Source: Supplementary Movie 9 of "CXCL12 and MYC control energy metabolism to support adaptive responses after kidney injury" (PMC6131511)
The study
The authors use a two-photon laser to destroy part of the pronephric duct (the tubule of the embryonic kidney) in living zebrafish embryos, film what the remaining duct cells do, and test which genes matter. In uninjured embryos of this age, duct cells migrate collectively from posterior to anterior.

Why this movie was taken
It is part of the test of the gene myca, which was knocked down with a morpholino; the text describes these injuries in 2-day-old embryos. Single panel, green on black. Green is GFP in the pronephric duct; the exact transgenic line is not stated for this movie. A fainter green strand beside the main one is not identified. Movies in this paper are maximum projections of confocal stacks, with the cranial side on the left. About 80 µm of duct was usually ablated. The printed clock runs from 03:30 h to 07:57 h, apparently time after injury, over 71 frames (roughly 4 min apart). No scale bar.

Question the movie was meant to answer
How do the duct cells on either side of a laser injury behave over these hours when myca is knocked down?

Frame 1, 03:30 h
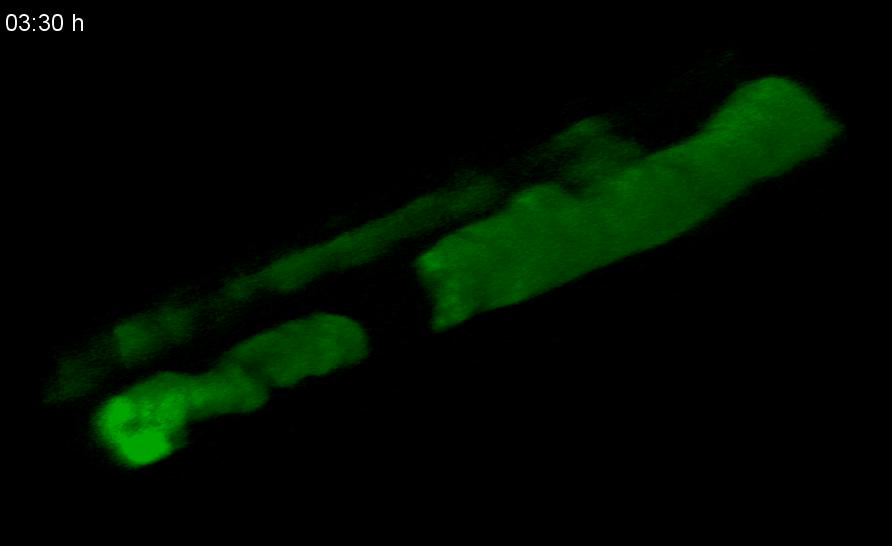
The zebrafish pronephric duct is a tube one epithelial cell layer thick that carries filtrate from the embryonic kidney back toward the cloaca. Its cells stay joined to their neighbours yet crawl together over the basement membrane, from posterior to anterior, against the direction of fluid flow; in other work this migration depends on that flow (PMC3399848). The laser has removed a stretch of tube. In other work caudal cells then speed up in their usual direction, while cranial cells must reverse theirs, until the two sides meet (PMC9322613). The experiment asks whether they do this with myca, a Myc-family transcription factor gene linked to growth and proliferation, knocked down.

At 3.5 hours the epithelium is still interrupted: no GFP-positive cells bridge the two stumps. That is already late, because embryos of this study filmed without knockdown had rejoined their stumps by roughly 3 to 3.5 hours. The caudal stump is broad and continuous, and its wound face is blunt and slightly notched, with corners that may be cells starting to protrude. Its width could reflect fluid or swollen tissue, but no lumen is resolved. The cranial segment is narrower, with a rounded end facing the wound, a constriction behind it and a brighter, bent cranial end, possibly tubule beginning to convolute. The faint strand alongside might be the opposite duct. One frame cannot show whether either stump is moving.

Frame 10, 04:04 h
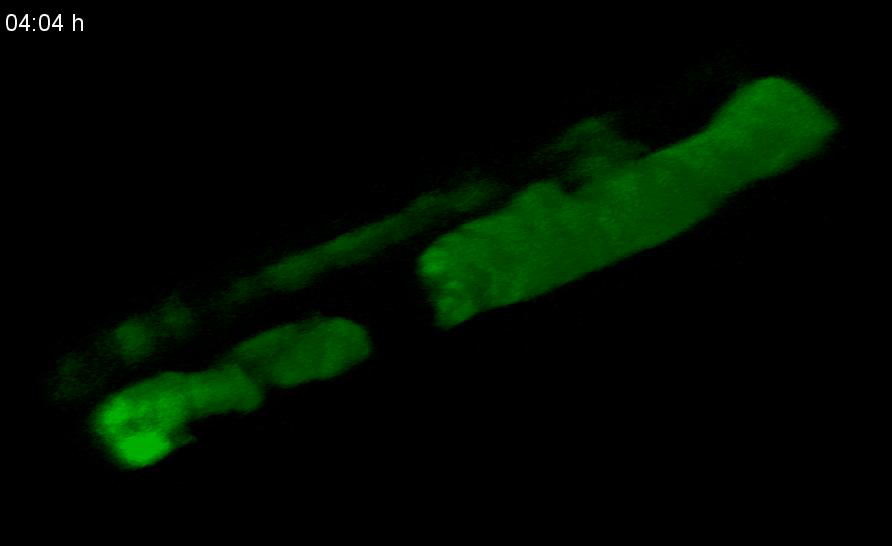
Neither stump makes clear headway into the gap over these 34 minutes, so the duct epithelium is holding position rather than migrating to close the wound. The caudal stump's leading cells, which would normally be carried cranially by collective migration, stay essentially in place. The wound face does change slightly: its pointed upper corner becomes rounder and small, brighter bumps stand out along the edge. That weakens the earlier idea that the corners were starting to protrude, and fits edge cells rounding up or drawing together, perhaps by actomyosin tension as the open end seals, though neither actin nor the lumen is visible.

The cranial segment keeps its rounded end and constriction, with shifts too small to call migration, and a tiny spur forms beside its bright, bent cranial end. A slow start is an unlikely excuse: in other work injured pronephric cells begin migrating at once and move fastest in the first hours (PMC4092191). The stall fits a limit set by reduced Myca, but damage to this particular embryo could produce the same half hour.

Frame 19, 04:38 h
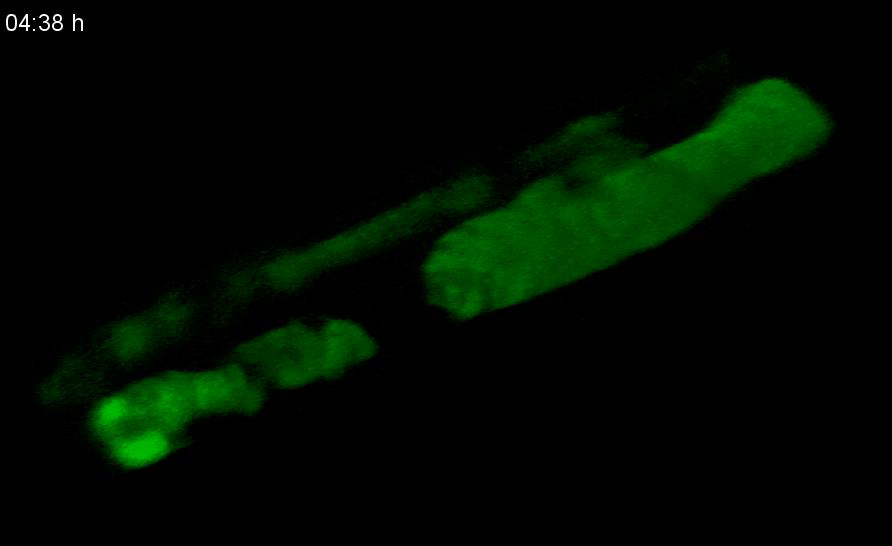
The caudal stump is rounding off its wound face rather than advancing. From about 04:20 its lower corner draws in while a dim bulge holding a small bright spot fills the notch above it, so the blunt, notched edge becomes a convex cap. The cap sits level with the old edge or slightly behind it, so no cells have moved cranially into the gap. Edge cells may be pulling together to close the open tube, but the lower part of the cap is fainter than its neighbours, so a swelling or damaged edge cell is as likely as a purse string; sealing itself is not visible.

The cranial stump reshapes more. Its wound-end cells gather into a brighter band, the epithelium behind them dims, and by 04:38 a notch indents its upper side while the tip narrows slightly toward the gap. Those end cells may be contracting or compacting as their neighbours thin, or damaged cells may be failing; GFP alone cannot say which. The tip's small extension is not yet migration, and a role for reduced Myca remains untested here.

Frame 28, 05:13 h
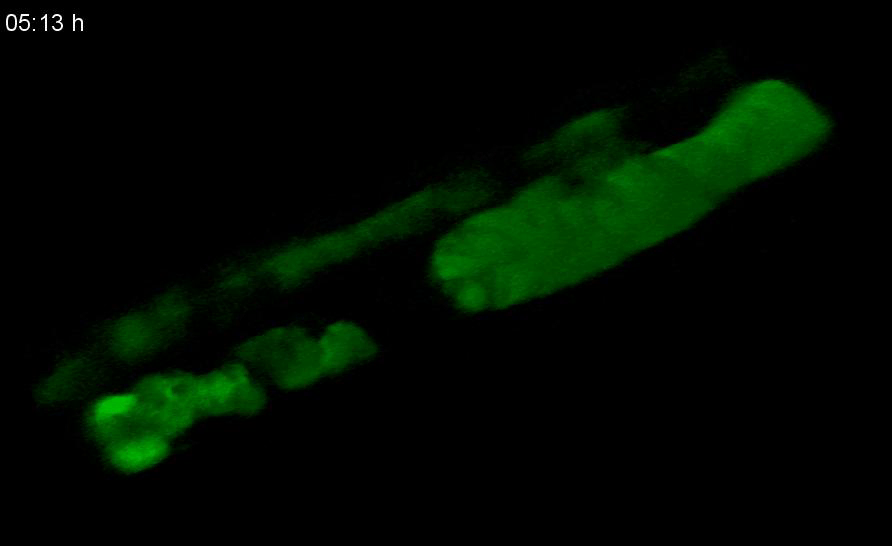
The duct epithelium loses ground at the caudal wound face, with no collective migration into the gap. The lower part of the cap, by 04:50 a thin rim of GFP around a bright spot, loses nearly all its signal by 04:54 to 04:58. Its disappearance exposes a rounded, brighter neighbour that was already there, and the front steps back by roughly a tenth of the stump's width. So abrupt a loss is better explained by an edge cell, or a small cluster, rupturing and leaking GFP, or being shed, than by a tightening cap; in other work GFP loss in laser-injured pronephros coincides with propidium iodide entry into dead cells (PMC4092191). No death marker is present here. The cranial tip stays put.

In the cranial stump, the notch gradually deepens, setting the bright wound-end cells apart as a lobe from the dimmer epithelium behind. Further cranially, the tubule turns patchy, one very bright cell or cluster stands out and lengthens, and a small dark, bright-rimmed hole becomes clear after about 05:01. It could be a vacuole, a bit of lumen or a gap between cells. Together these changes suggest cell damage or stress at both stumps rather than coordinated advance, but without a control neither can be pinned on reduced Myca.

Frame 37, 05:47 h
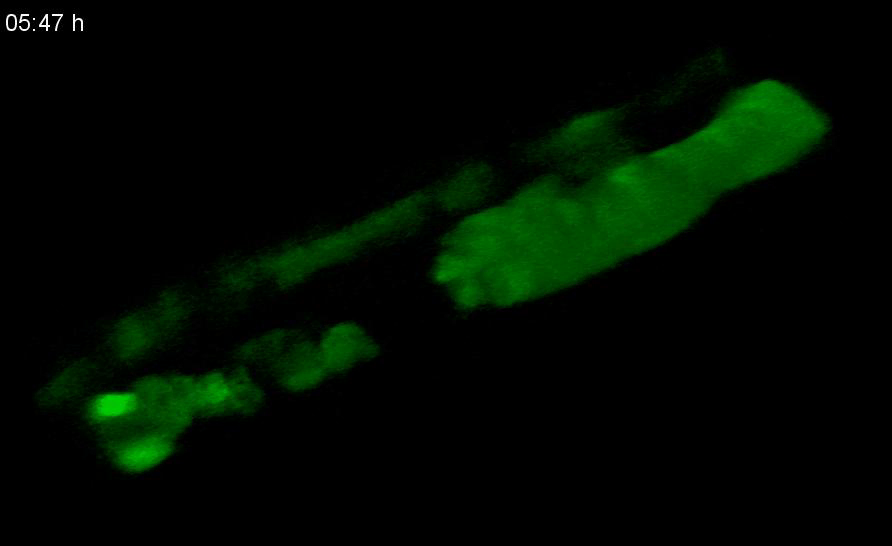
The duct still is not migrating into the wound: the cranial tip holds its place and the caudal front stays at the level it fell back to after the loss at its lower edge, so about half an hour more passes with the gap unclosed. At the caudal stump, what remains of the cap breaks up into small lobes, mostly after 05:39, as its upper shoulder draws back and the lower bead begins to lose its rounded outline. Edge cells are probably rounding or contracting individually, which argues against a tightening, sealed cap. The lobes could also be short protrusions, but they gain no ground.

The cranial epithelium looks less healthy. Cells behind the wound-end lobe keep losing GFP signal, and across the old constriction the two pieces are barely linked, if at all. The dark hole fades by about 05:32, making a stable lumen less likely. Near 05:36 a small ring appears at the edge facing the constriction, then that end turns dim and mottled. Blebbing or vacuolation in damaged cells would fit, though cell death is unproven and reduced Myca's contribution remains unknown.

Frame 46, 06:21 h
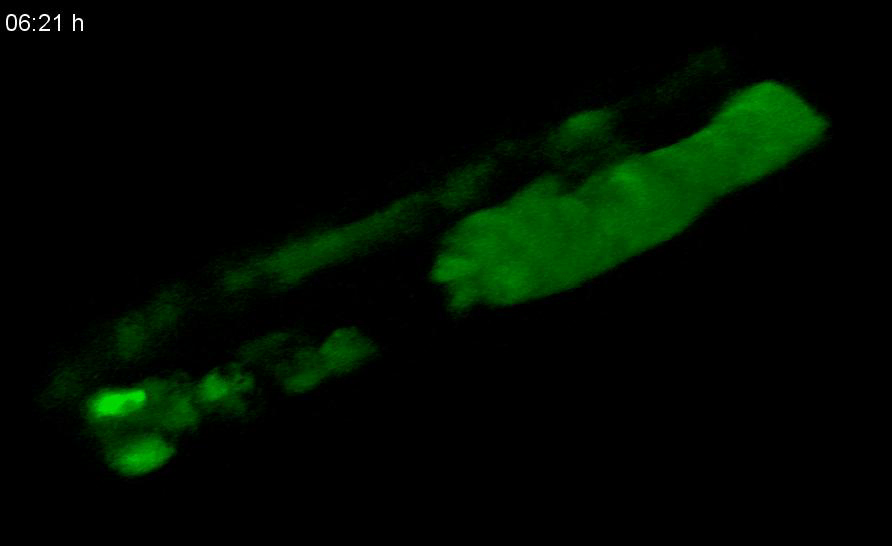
The cranial epithelium is coming apart while the caudal stump survives without closing the wound. Cranially, the cells between the bright, bent end and the old constriction keep losing GFP and turn mottled. By about 06:18 a bright knot of cells there has only a faint link to its cranial neighbours, with a ragged, partly ring-like fringe facing the constriction. The wound-end lobe also dims, and its tip stays put. Fragmentation and vacuolation of dying cells are now more likely than simple contraction, although GFP loss alone cannot prove death. One very bright cranial cell or cluster lengthens caudally by about a third, partly by 05:58 and further by 06:21. Its neighbours do not follow, so it is probably changing shape rather than leading migration.

At the caudal face, the lobes sharpen into short, finger-like projections, including a pointed lower corner present from about 05:55. This revives the possibility that edge cells are protruding, but the front gains almost no ground. Protrusion without collective advance would fit a motility defect; without a control, reduced Myca remains only a candidate cause.

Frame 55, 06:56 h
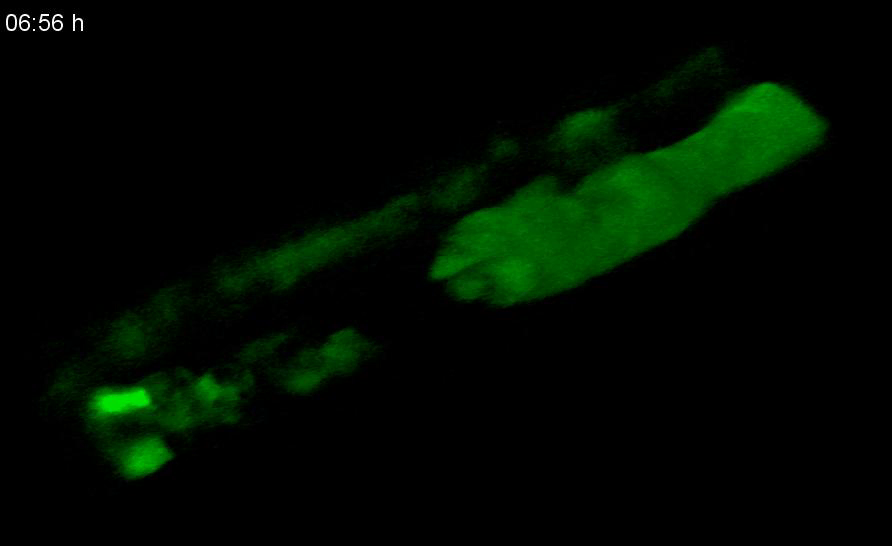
The caudal stump's edge cells stay active but still do not lead the epithelium into the wound, and another part of the edge may be failing. The pointed lower corner fades from about 06:41 and is gone by 06:52, within one frame interval, leaving a rounded, dimmer lobe by 06:56; the small fingers above it give way to one broader wedge. The corner could be a protrusion that withdrew, but fading before a sudden disappearance also fits an edge cell losing its GFP, as one seemed to do near 04:54. The front elsewhere holds its position and the stump stays bright and continuous, so most of these cells are alive but not migrating collectively.

The cranial epithelium keeps deteriorating. Around the bright knot, dim, mottled signal pocked with small dark holes spreads toward the bent end, mostly after 06:41, probably from blebbing or vacuolating cells rather than a repaired tube. The strand reaching toward the wound-end lobe thins, and the lower arm of the bent end narrows. Because the caudal stump keeps its GFP signal, bleaching alone is an unlikely cause. Cell death remains unproven, and reduced Myca could contribute to either stump's behaviour.

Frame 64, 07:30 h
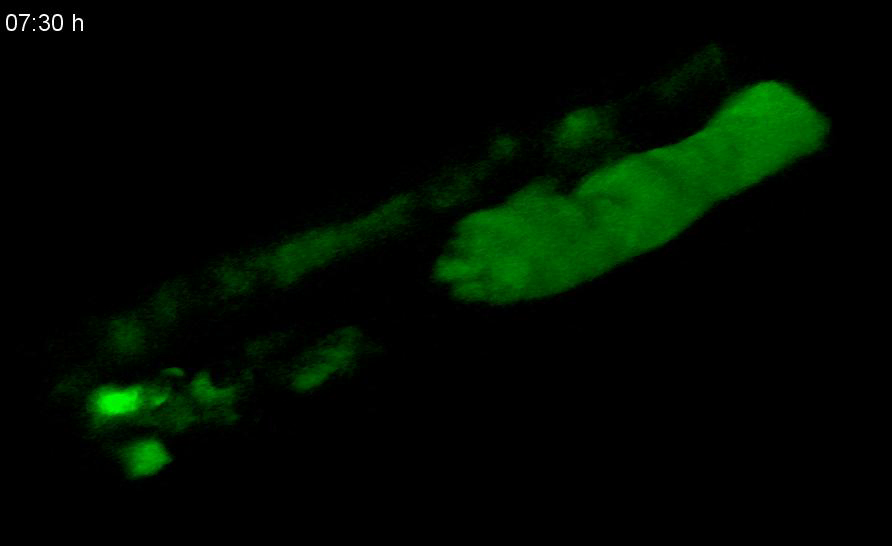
The cranial epithelium is breaking into separate remnants, while the caudal stump stays intact but its front does not move. The brightest cranial cell or cluster, which had lengthened toward the wound, now loses that extension: a thin bright sliver appears at its wound-facing end by 07:03, and the main body shortens to a compact block by 07:30. From about 07:15 a small bright arc also appears above the mottled cells. Shrinkage with blebs or fragments would fit dying cells, though a living cell rounding up could look similar and no death marker is present. The strand toward the wound-end lobe has almost vanished, and the lobe itself dims and narrows without advancing.

At the caudal face, the single wedge splits into several short fingers from about 07:03, yet the front gains no ground. Edge cells therefore keep remodelling, probably protruding without pulling their followers along. A crease deepens behind the front, while the epithelium farthest from the wound creeps slightly cranially, so followers may be pressing up against cells that have stalled. Reduced Myca could explain the missing advance, but so could injury severity or loss of a viable cranial partner.

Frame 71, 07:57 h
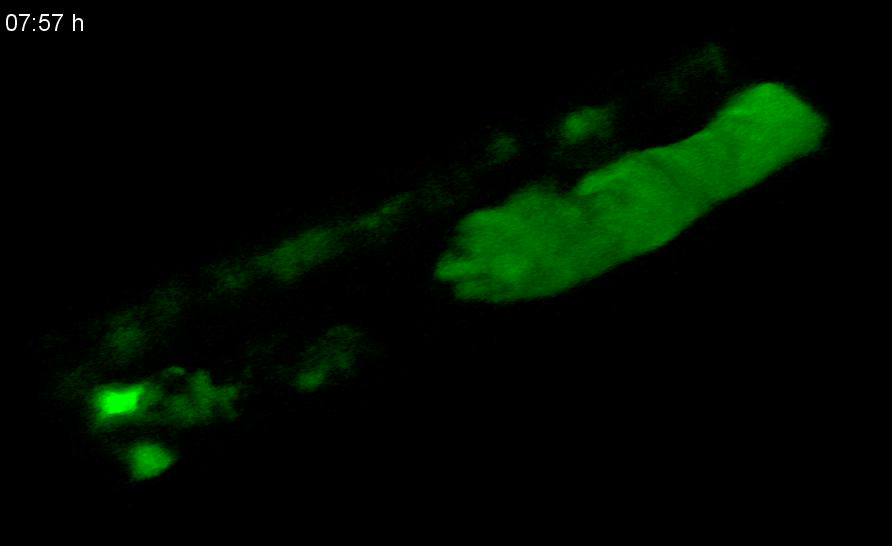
The duct is still interrupted as the movie ends: most of the caudal epithelium survives but does not migrate into the wound, and the cranial remnants keep deteriorating. At the caudal face, edge cells still hold several short fingers, the lower ones slightly straighter, but their tips stay where they were. Over the whole recording the edge has reshaped repeatedly and probably lost one or two cells, while the farthest followers crept a little cranially. The stalled front therefore probably reflects failed traction or coordination at the edge, worsened by edge-cell loss, rather than immobility of the whole stump.

Cranially, the sliver beside the brightest cell fades by about 07:53, while the knot loses its outline and merges into mottled, hole-pocked signal. The wound-end lobe dims to a faint patch with one brighter spot. Dying, fragmenting cells remain the best guess: the caudal stump and the brightest cranial cell have grown brighter over the movie and the neighbouring strand shows no overall dimming, so bleaching explains little.

In other work, injured zebrafish kidney epithelium closes such gaps by migration from both sides (PMC4092191), and embryos of this study without knockdown rejoined within about 3.5 hours. The open gap here fits a need for Myca, but this single embryo cannot exclude injury severity or morpholino toxicity.

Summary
The zebrafish pronephric duct is an epithelial tube whose cells stay joined while crawling cranially. In other work, repair requires caudal cells to speed up and cranial cells to reverse direction until the two sides meet (PMC9322613). Here, with myca knocked down, the two stumps part ways. The caudal epithelium stays bright and continuous. Its blunt wound face rounds into a cap by 04:38, then abruptly loses the lower part of that cap near 04:54, probably an edge cell dying or being shed. The rest breaks into lobes by 05:47 and into short fingers or wedges that change until 07:57; a pointed lower corner vanishes just as suddenly near 06:52. The front ends behind where it began, by up to a quarter of the stump's width.

The cranial epithelium deteriorates. Its wound-end cells bunch into a lobe by 04:38 while the cells behind them dim. By 05:47 the tubule is patchy and nearly divided, by 06:56 it is mottled with small dark holes, and by 07:57 only separate remnants keep GFP. Dying cells are the likeliest cause, without proof. The gap never closes.

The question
With myca knocked down, neither stump migrates into the wound between 03:30 and 07:57. The caudal cells mostly survive and remodel their edge without advancing (compare 03:30, 05:47 and 07:57). The cranial cells, which should reverse and move caudally, shift their tip only slightly toward the gap by 04:38, then lose GFP and fragment (05:47 to 07:57). Embryos without knockdown in the same study closed their gaps within about 3.5 hours, so this gap stays open well past the usual time.

The movie therefore describes the behaviour clearly for this embryo and period, but only partly answers whether myca is responsible. It has no measure of knockdown and no view before 03:30 or after 07:57, and the comparison embryos used other reporters. In another myca knockdown embryo of the study, one stump crossed much of the gap, roughly 35 µm in the first hour, while the other failed to advance. Knockdown does not always stop both sides, so injury severity or morpholino toxicity may add to the stall here.

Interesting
First, caudal edge cells change shape repeatedly without gaining ground, and some seem to be lost. They may protrude but lack traction, or keep dying as they reach the edge. I am sure of the reshaping and of the sudden GFP loss near 04:54, less sure that the fingers are true protrusions or that the 06:52 loss is death rather than retraction. Actin and membrane reporters with a live death marker, in matched control-morpholino embryos and with myca rescue, would test this.

Second, the caudal stump shortens from both ends: its front slips back while the epithelium farthest from the wound creeps cranially, by roughly a tenth to a third of the stump's width over the movie. A crease deepens between them, clear by 06:56 and 07:57. Followers may keep some of their normal cranial migration and buckle against a stalled front, or the tube may be collapsing or tilting. My confidence is moderate in the creep and low in its cause. Tracking labelled nuclei and imaging the lumen would separate these.

Third, the cranial stump fails while the caudal one survives. Lost connection to the duct, spreading laser damage or greater sensitivity to knockdown could explain it. The asymmetry is clear, and bleaching is a poor explanation because the caudal stump and the brightest cranial cell brighten while the neighbouring strand shows no overall dimming. Loss of focus remains possible for the cranial end. A live death marker, a second fluorophore and unablated knockdown embryos would help.

